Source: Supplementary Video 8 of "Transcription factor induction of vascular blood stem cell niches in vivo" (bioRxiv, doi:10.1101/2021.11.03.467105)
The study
The authors ask which transcription factors control the identity of the endothelial cells that form the niche for hematopoietic stem and progenitor cells (HSPCs). In zebrafish embryos the transient niche is the caudal hematopoietic tissue (CHT), a venous plexus in the tail.

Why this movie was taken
It is part of the tests of HSPC behaviour after transcription factor overexpression. A live 72 hpf embryo is filmed in the tail; it was injected at the one-cell stage with plasmids driving ETV2, SOX7 and Nr2f2 from the ubiquitous ubi promoter. Left panel: mrc1a 1.3kb:GFP (green), a reporter for niche endothelial cells, and runx1:mCherry (magenta), a nuclear HSPC marker. Right panel: runx1:mCherry alone in grayscale, same field. The red arrow marks a GFP-expressing dorsal vessel outside the CHT; the open arrowhead marks the CHT, at the bottom. Time-lapse microscopy, one frame every 2 min for about 6.5 h; no clock is printed. Scale bar 50 µm.

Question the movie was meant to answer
How do runx1:mCherry+ cells behave over time at the GFP-expressing dorsal vessel, with the CHT in the same field for reference?

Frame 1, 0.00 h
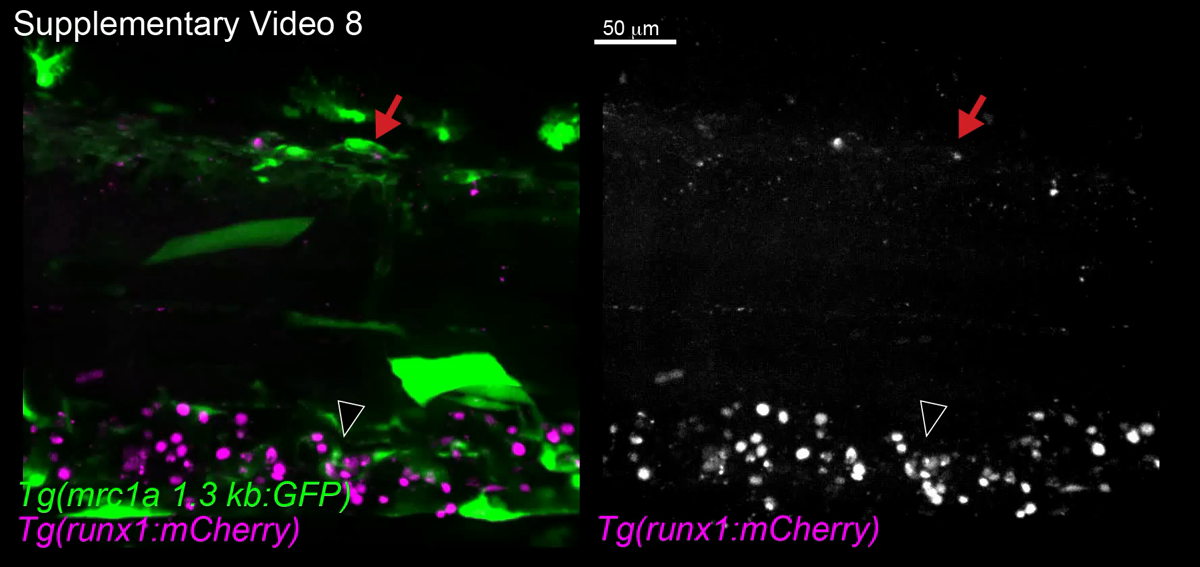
The zebrafish tail at 72 hpf houses a temporary blood stem cell niche, the CHT, a venous plexus ventral to the axial muscle. In normal embryos, HSPCs bud from the dorsal aorta, travel in the blood, lodge among CHT endothelial cells that can fold around them, and divide there before moving on to thymus and kidney. This embryo tests whether niche identity can be imposed elsewhere: ubi-driven ETV2, SOX7 and Nr2f2, inherited mosaically from injected plasmids, may switch on the niche endothelial program in other cells.

The normal niche is already well stocked, with dozens of runx1:mCherry+ nuclei in the CHT, some clustered against mrc1a:GFP+ endothelium near the arrowhead. The mrc1a reporter is also active in patches along the dorsal vessel, and in large isolated cells between the two sites whose elongated, slanted shapes suggest muscle fibres. Reporter activity alone therefore doesn't prove a cell has become niche endothelium.

Only a few runx1:mCherry+ cells sit dorsally: one bright, round one beside GFP+ cells, a fainter signal at the arrow, and another farther along. Whether they are lodged, crawling or passing in the blood can't be told from one frame; how long they stay, and whether they divide, will be the test.

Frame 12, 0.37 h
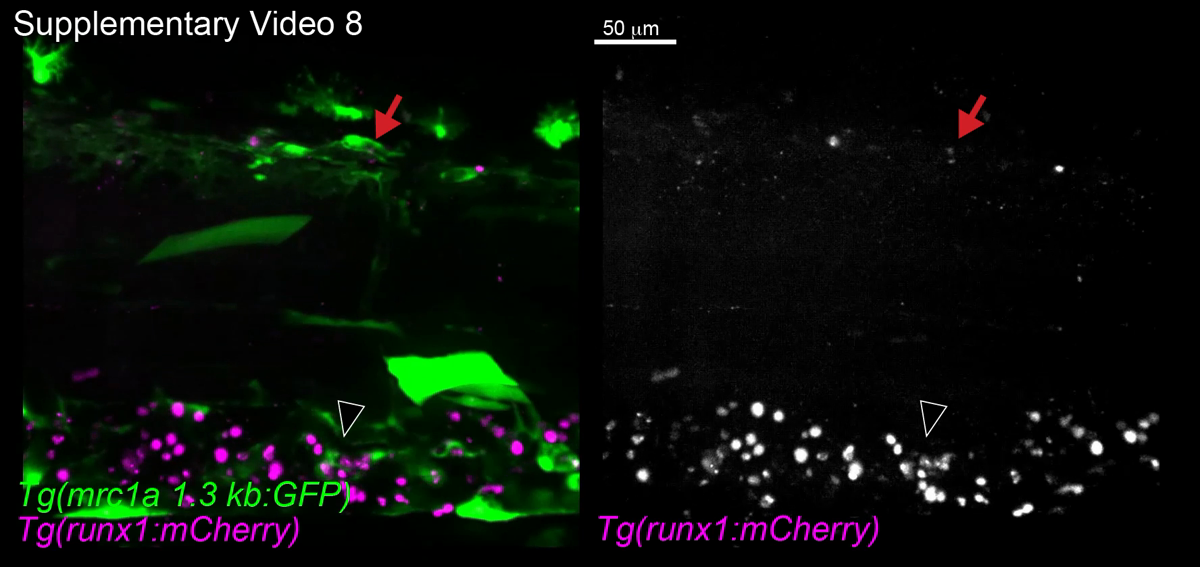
One dorsal runx1:mCherry+ body moves too slowly to be riding in the blood. The one farthest along the dorsal vessel shifts about 14 µm dorsally in the first 8 minutes, its signal bending into a C as it rounds the end of a GFP+ cell. It then rounds up and stays against that cell for the rest of the interval. Blood flow would sweep a free cell away between frames, so roughly 2 µm per minute with deformation fits an HSPC crawling or squeezing along a vessel wall, followed by arrest. It is smaller than the round dorsal nucleus and starts with a speck beside it, so a fragment carried by a macrophage is a less likely alternative. Adhesion to the GFP+ endothelium is plausible, but not shown here.

The round HSPC nearer the arrow barely moves over 22 minutes, suggesting it is lodged. The arrow's own signal remains too faint to call. No dorsal cell visibly divides.

The CHT holds both behaviours at once: the cluster near the arrowhead largely stays put, while several neighbours shift position within minutes. The dorsal cells' pause-and-move pattern therefore resembles that of the normal niche, though 22 minutes is too short to show lasting retention.

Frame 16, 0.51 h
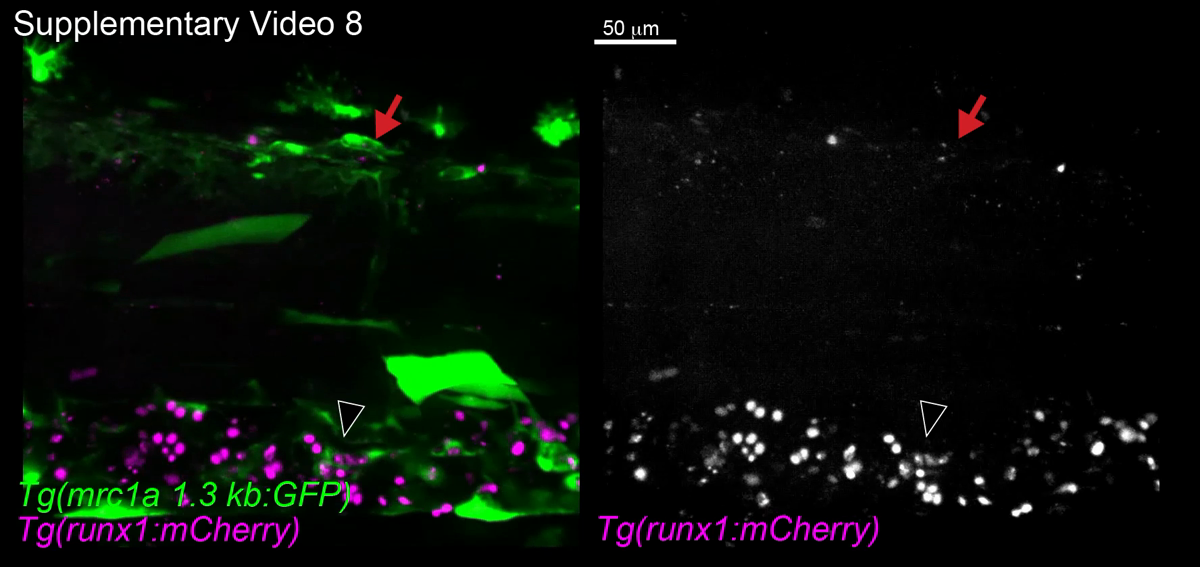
The two bright dorsal HSPCs remain lodged, extending their retention to about half an hour for the round one and about 20 minutes for the far one that crawled in earlier. Both runx1:mCherry+ nuclei hold their places beside GFP+ cells over these 8 minutes, with shifts of no more than a micron or two. Stable adhesion to the endothelium is probable, but confinement in a narrow or poorly perfused vessel would look the same. The signal at the arrow dwindles to small specks, so it isn't yet evidence of an HSPC held there.

The CHT shows active movement among anchored neighbours. One HSPC toward its far end moves steadily by almost 20 µm, stretching before it becomes compact again. That is about 2 µm per minute, like the dorsal cell's earlier move, and fits crawling through the plexus. The cluster beneath the arrowhead keeps its overall arrangement. No dorsal HSPC divides.

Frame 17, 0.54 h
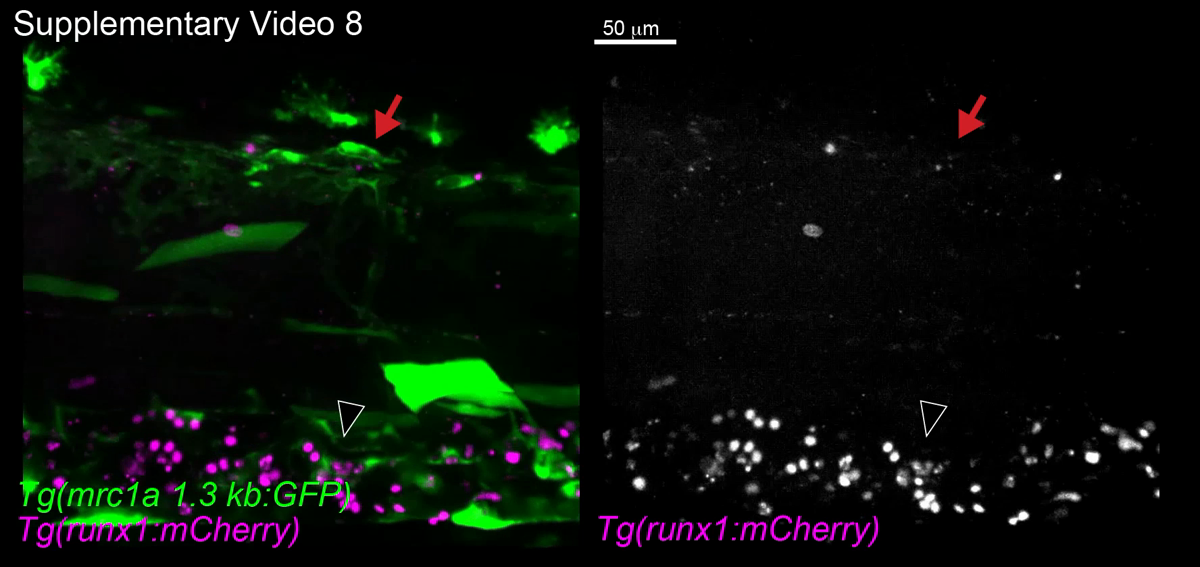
Both bright dorsal HSPCs stay lodged over these 2 minutes. They shift along with the GFP+ cells and muscle fibres around them, so the tail moved slightly in position and depth and the cells themselves didn't migrate. The far cell remains against the end of the same elongated GFP+ cell, and the small runx1:mCherry spot near the arrow keeps its place just beneath a GFP+ vessel cell, though it is still too faint to call an HSPC.

The change in depth sharpens an oval mCherry+ nucleus, faint before, that overlies a slanted GFP+ fibre. At about 12 µm long, it is larger than the compact HSPC nuclei in the CHT and is probably a muscle nucleus with ectopic reporter activity. Like mrc1a:GFP, the runx1 signal alone therefore doesn't establish cell identity.

A faint GFP+ loop also comes into view below the dorsal vessel, probably an intersegmental vessel, and its appearance reflects focus rather than growth. The CHT remains densely stocked.

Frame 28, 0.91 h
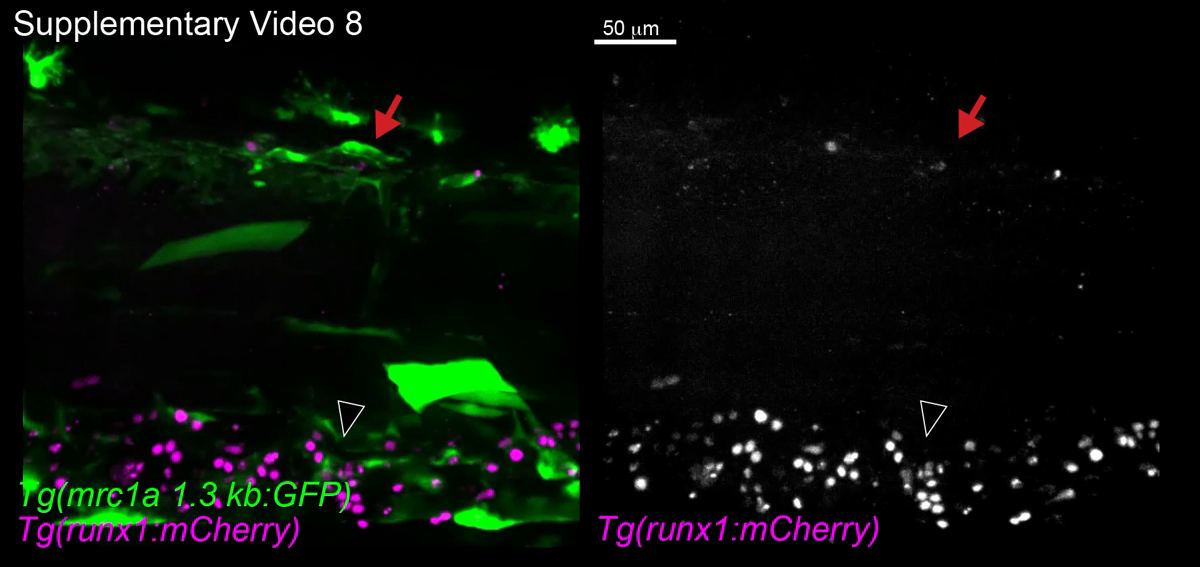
The two dorsal HSPCs are still retained, now for about 55 minutes (the round one) and 45 minutes (the far one). Neither divides. The far runx1:mCherry+ cell stays against the end of its GFP+ neighbour. The round cell holds its place but dims and broadens, probably because it is slipping out of the focal plane. At the arrow, a faint, uneven mCherry patch about 10 µm wide has replaced the small specks beneath the GFP+ vessel cell. It could be an HSPC at another depth or debris inside a phagocyte, and it lacks the compact nucleus that would settle it.

The CHT keeps mixing stationary and motile HSPCs. A dim cell beside the anchored pair near the arrowhead creeps about 12 µm dorsally past them in 10 minutes, while another stretches and travels about 20 µm in roughly 15 minutes. Both rates fit crawling.

The large oval nucleus fades together with a GFP+ fibre elsewhere in the muscle, so a depth change explains its loss better than cell death.

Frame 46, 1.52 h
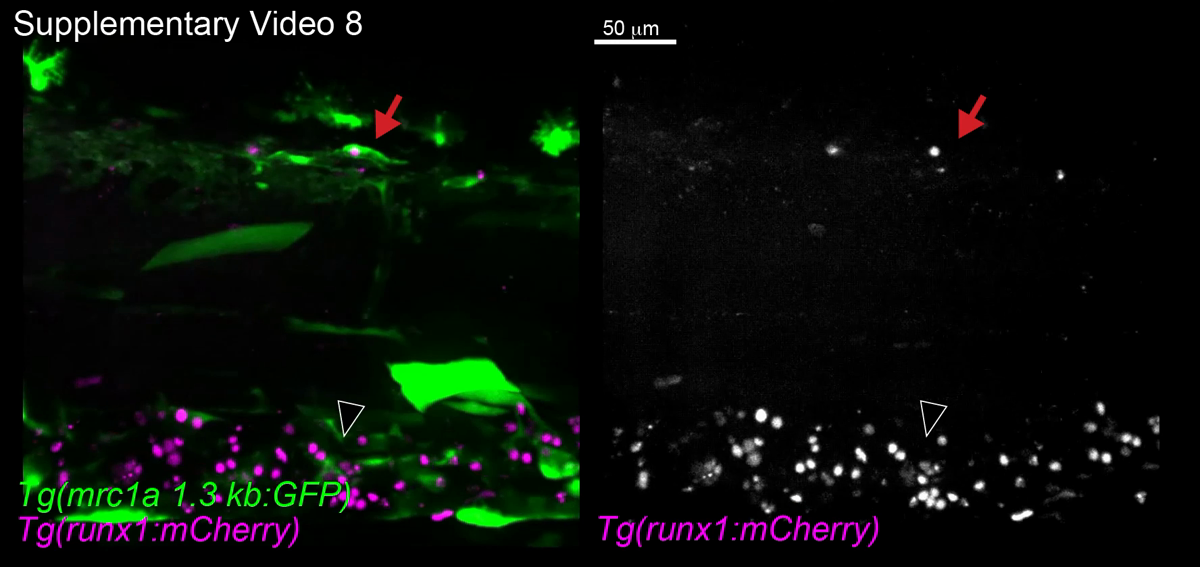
A new HSPC has lodged at the arrow. A bright, compact runx1:mCherry+ nucleus, absent at 1.02 h, sits against the end of the GFP+ vessel cell at 1.05 h and moves 10 µm onto it by 1.12 h. It goes on another 8 µm, comes back about 9 µm by 1.25 h, and then holds within 2-3 µm. The faint patch persists about 10 µm below, so it didn't become this cell. The endothelium's focus hardly changes, so arrival, probably by blood, fits better than a depth shift. Another HSPC, caught dorsal to the CHT at 1.02 h and then gone, shows that cells are in transit, but can't be linked to this arrival.

The two earlier dorsal HSPCs remain, now for roughly 90 and 80 minutes, so adhesion looks likelier, though trapping isn't excluded.

The CHT probably hosts a division: toward the end of the plexus farthest from the arrowhead on the round cell's side, an unusually large nucleus that had stayed put pinches into two lobes from 1.35 h. The lobes still touch at 1.52 h. No dorsal HSPC divides.

The large oval nucleus faintly returns over the slanted fibre, supporting depth change over death.

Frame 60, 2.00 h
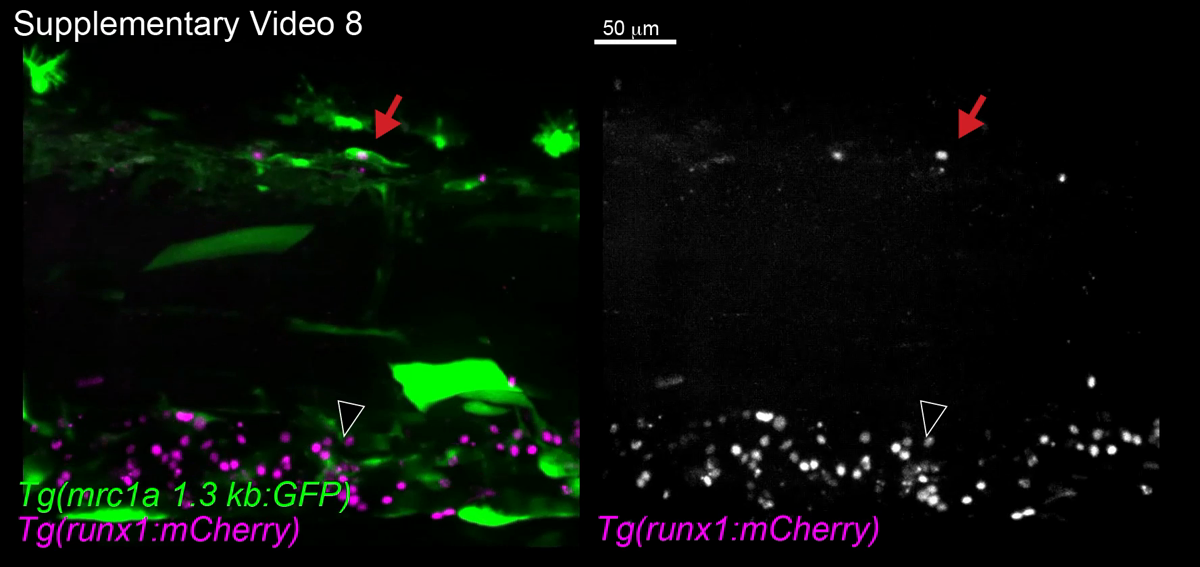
The newest dorsal HSPC is retained but not immobile: it moves back and forth along the GFP+ vessel cell at the arrow. Its runx1:mCherry+ nucleus shifts about 14 µm between 1.59 and 1.69 h, returns by 1.76 h, moves out again by 1.93 h and is partway back at 2.00 h. The other two dorsal HSPCs hold their places, so tail movement isn't the cause. Crawling on the endothelium fits best, though a loosely tethered cell rocked by flow could look similar. This cell has now stayed nearly an hour, against roughly 2 h and 1.8 h for the others, and none divides.

The suspected CHT division holds up: the two lobes round into two compact nuclei by 1.73 h and pivot around each other, still touching at 2.00 h. The normal niche in this embryo therefore supports proliferation during the movie.

At the CHT's dorsal edge, an elongated HSPC creeps about 17 µm dorsally past the end of the large GFP+ fibre by 1.93 h, then pauses. At under 1 µm per minute, it is probably crawling along a draining vessel or through tissue. Most of the CHT remains densely occupied.

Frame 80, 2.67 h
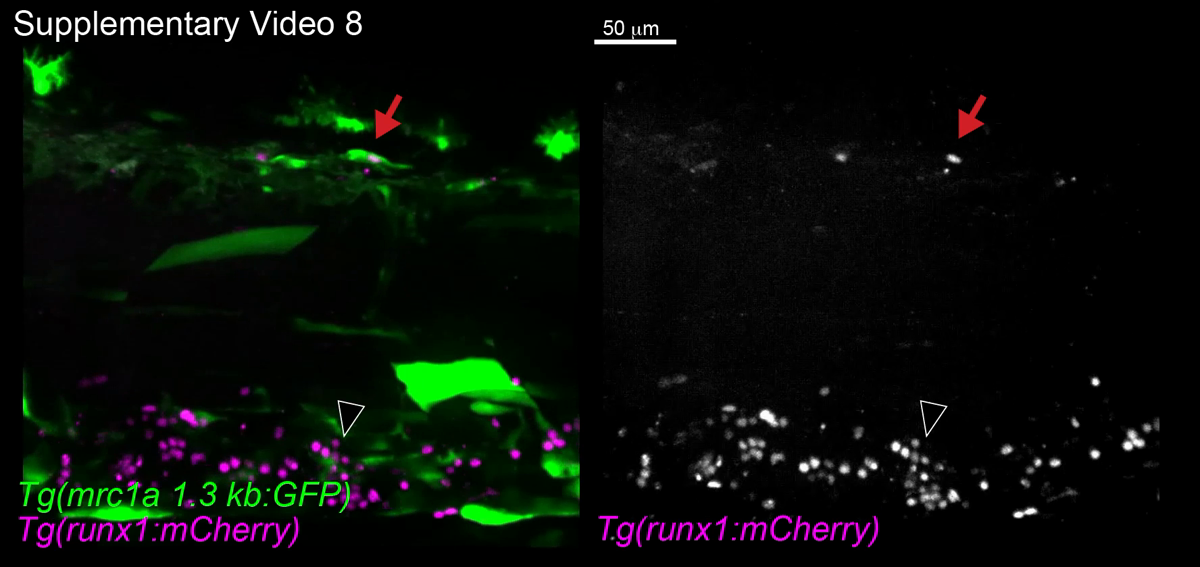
The dorsal site loses one HSPC while two remain. The far runx1:mCherry+ nucleus, compact at 2.00 h after about 2 h of retention, sheds a small piece at 2.03 h and breaks by 2.17 h into two unequal bodies and a dim speck beside the same GFP+ cell. The pieces shrink and dim to small specks by 2.67 h. They are too small and unequal to be daughter nuclei, and the nucleus was already smaller than its dorsal neighbours. Stepwise fragmentation and death is likely. In the normal CHT, macrophages engulf HSPCs, which become apoptotic only afterwards (PMC9524573), but no macrophage is labelled here. The GFP+ neighbour stays visible, so focus alone is an unlikely explanation.

The HSPC at the arrow keeps shuttling 8-12 µm along one GFP+ vessel cell, now retained for about 1.6 h. Its repeated return to the same places suggests a tether or confined pocket rather than directed crawling. The round HSPC holds its place at 2.67 h, and neither visibly divides.

In the CHT, the pair near the arrowhead stays anchored while the cells below rearrange. The HSPC at the dorsal edge drifts about 5 µm ventrally and back, so its earlier advance has stalled.

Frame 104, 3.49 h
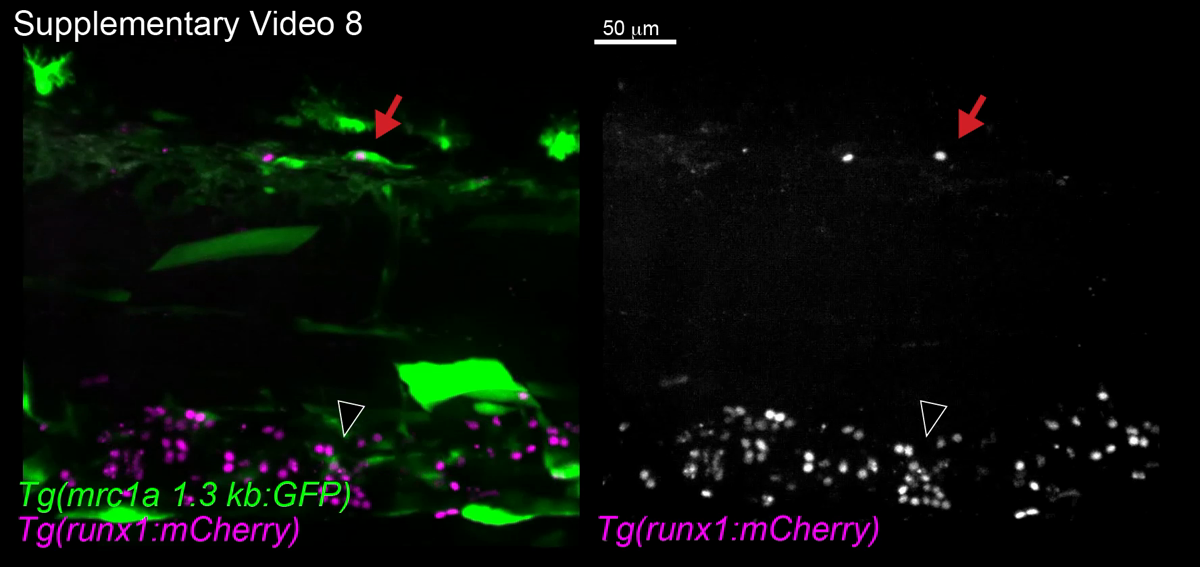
Two HSPCs remain at the dorsal vessel, and the one at the arrow has quieted down. Its runx1:mCherry+ nucleus still swings out 6-7 µm along its GFP+ cell at 2.88-2.91 h and again at 3.05 h, but from about 3.1 h it stays within roughly 3 µm. It has now been retained for about 2.4 h. Firmer adhesion or a snugger pocket would explain the damped shuttling. The round HSPC reaches about 3.5 h, shifting only a few microns and sharpening late, probably as it returns to focus. Neither divides. The specks left by the lost cell fade without a compact nucleus reappearing, consistent with debris clearance but not proof of death.

In the CHT, the pair near the arrowhead stays anchored while neighbours rearrange, and an isolated HSPC just dorsal to the plexus is gone by 2.81 h. In the half of the plexus on the round cell's side, a speckled mCherry+ mass about 20 µm wide fills with bright bits around 2.9 h, then loosens by 3.49 h. It has been there since the start, so it didn't form now. It may be a macrophage carrying HSPC fragments, although crowded cells could look similar. The HSPC beside the large GFP+ fibre drops about 16 µm ventrally by 2.81 h, then creeps partly back.

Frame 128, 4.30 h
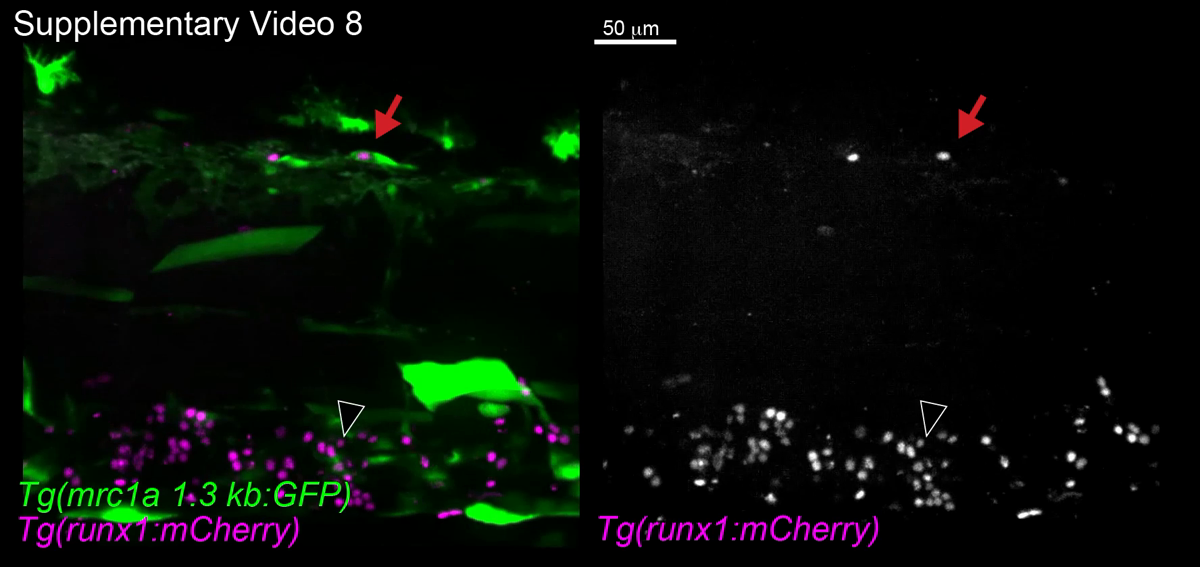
The dorsal vessel now acts as a stable holding site: both HSPCs stay put while CHT neighbours migrate. The runx1:mCherry+ nucleus at the arrow shows no net movement beyond the GFP+ cell's slight drift, after about 3.2 h of retention. GFP+ walls now outline an oval space around it, with signal above, below and at both ends, so it probably sits in an endothelial pocket like those described around lodged HSPCs in the CHT and kidney (PMC9391045), although a view without depth can't prove enclosure. The round HSPC reaches 4.3 h. Neither divides, and no new HSPC lodges here. The lost cell leaves only a faint trace, fitting debris clearance.

In the CHT, the pair near the arrowhead remains anchored. Two HSPCs farther along move toward it one behind the other, each by about 16 µm after 4.03 h, probably crawling through a shared channel. By 3.76 h another HSPC creeps dorsally to join the one beside the large GFP+ fibre; it was separate beforehand, so this pairing is probably an encounter rather than a division. Below them, small mCherry+ fragments drift up to a compact nucleus from 4.16 h, and at 4.30 h one lies alongside it as a second bar. Because the fragment came from elsewhere, this isn't a division.

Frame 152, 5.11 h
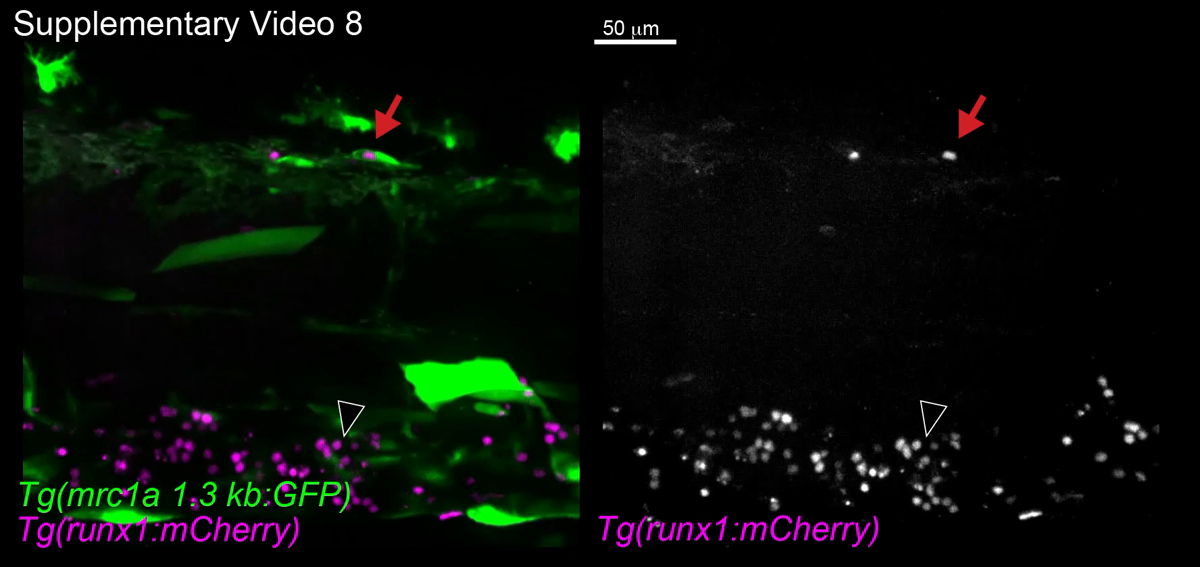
The dorsal vessel keeps both of its HSPCs, so retention there now lasts about 5.1 h for the round cell and 4 h for the one at the arrow. The round runx1:mCherry+ nucleus barely moves, while the arrow cell holds its position for most of the interval and then edges 3-4 µm along its GFP+ neighbour. That is small against its earlier shuttling, and fits a cell that is still alive and adjusting its contact, with adhesion or a snug pocket as possible holds. Neither divides, and no other HSPC lodges. A tiny mCherry+ body, less than half the width of an HSPC nucleus, wanders tens of microns along the dim GFP+ meshwork beyond the round cell and vanishes by 5.11 h. It is probably debris inside a moving phagocyte.

CHT cells keep moving and stopping. The two HSPCs that had set off in single file continue at about 1 µm per minute, the leader reaching the crowd beneath the arrowhead by 4.57 h and the follower by about 4.84 h. Beneath the large GFP+ fibre, the compact nucleus and the fragment beside it part: the fragment attaches to the end of a small GFP+ cell by 4.40 h, while the nucleus stays whole, stretches and moves about 20 µm ventrally by 4.71 h. The pair at the fibre's end remains together.

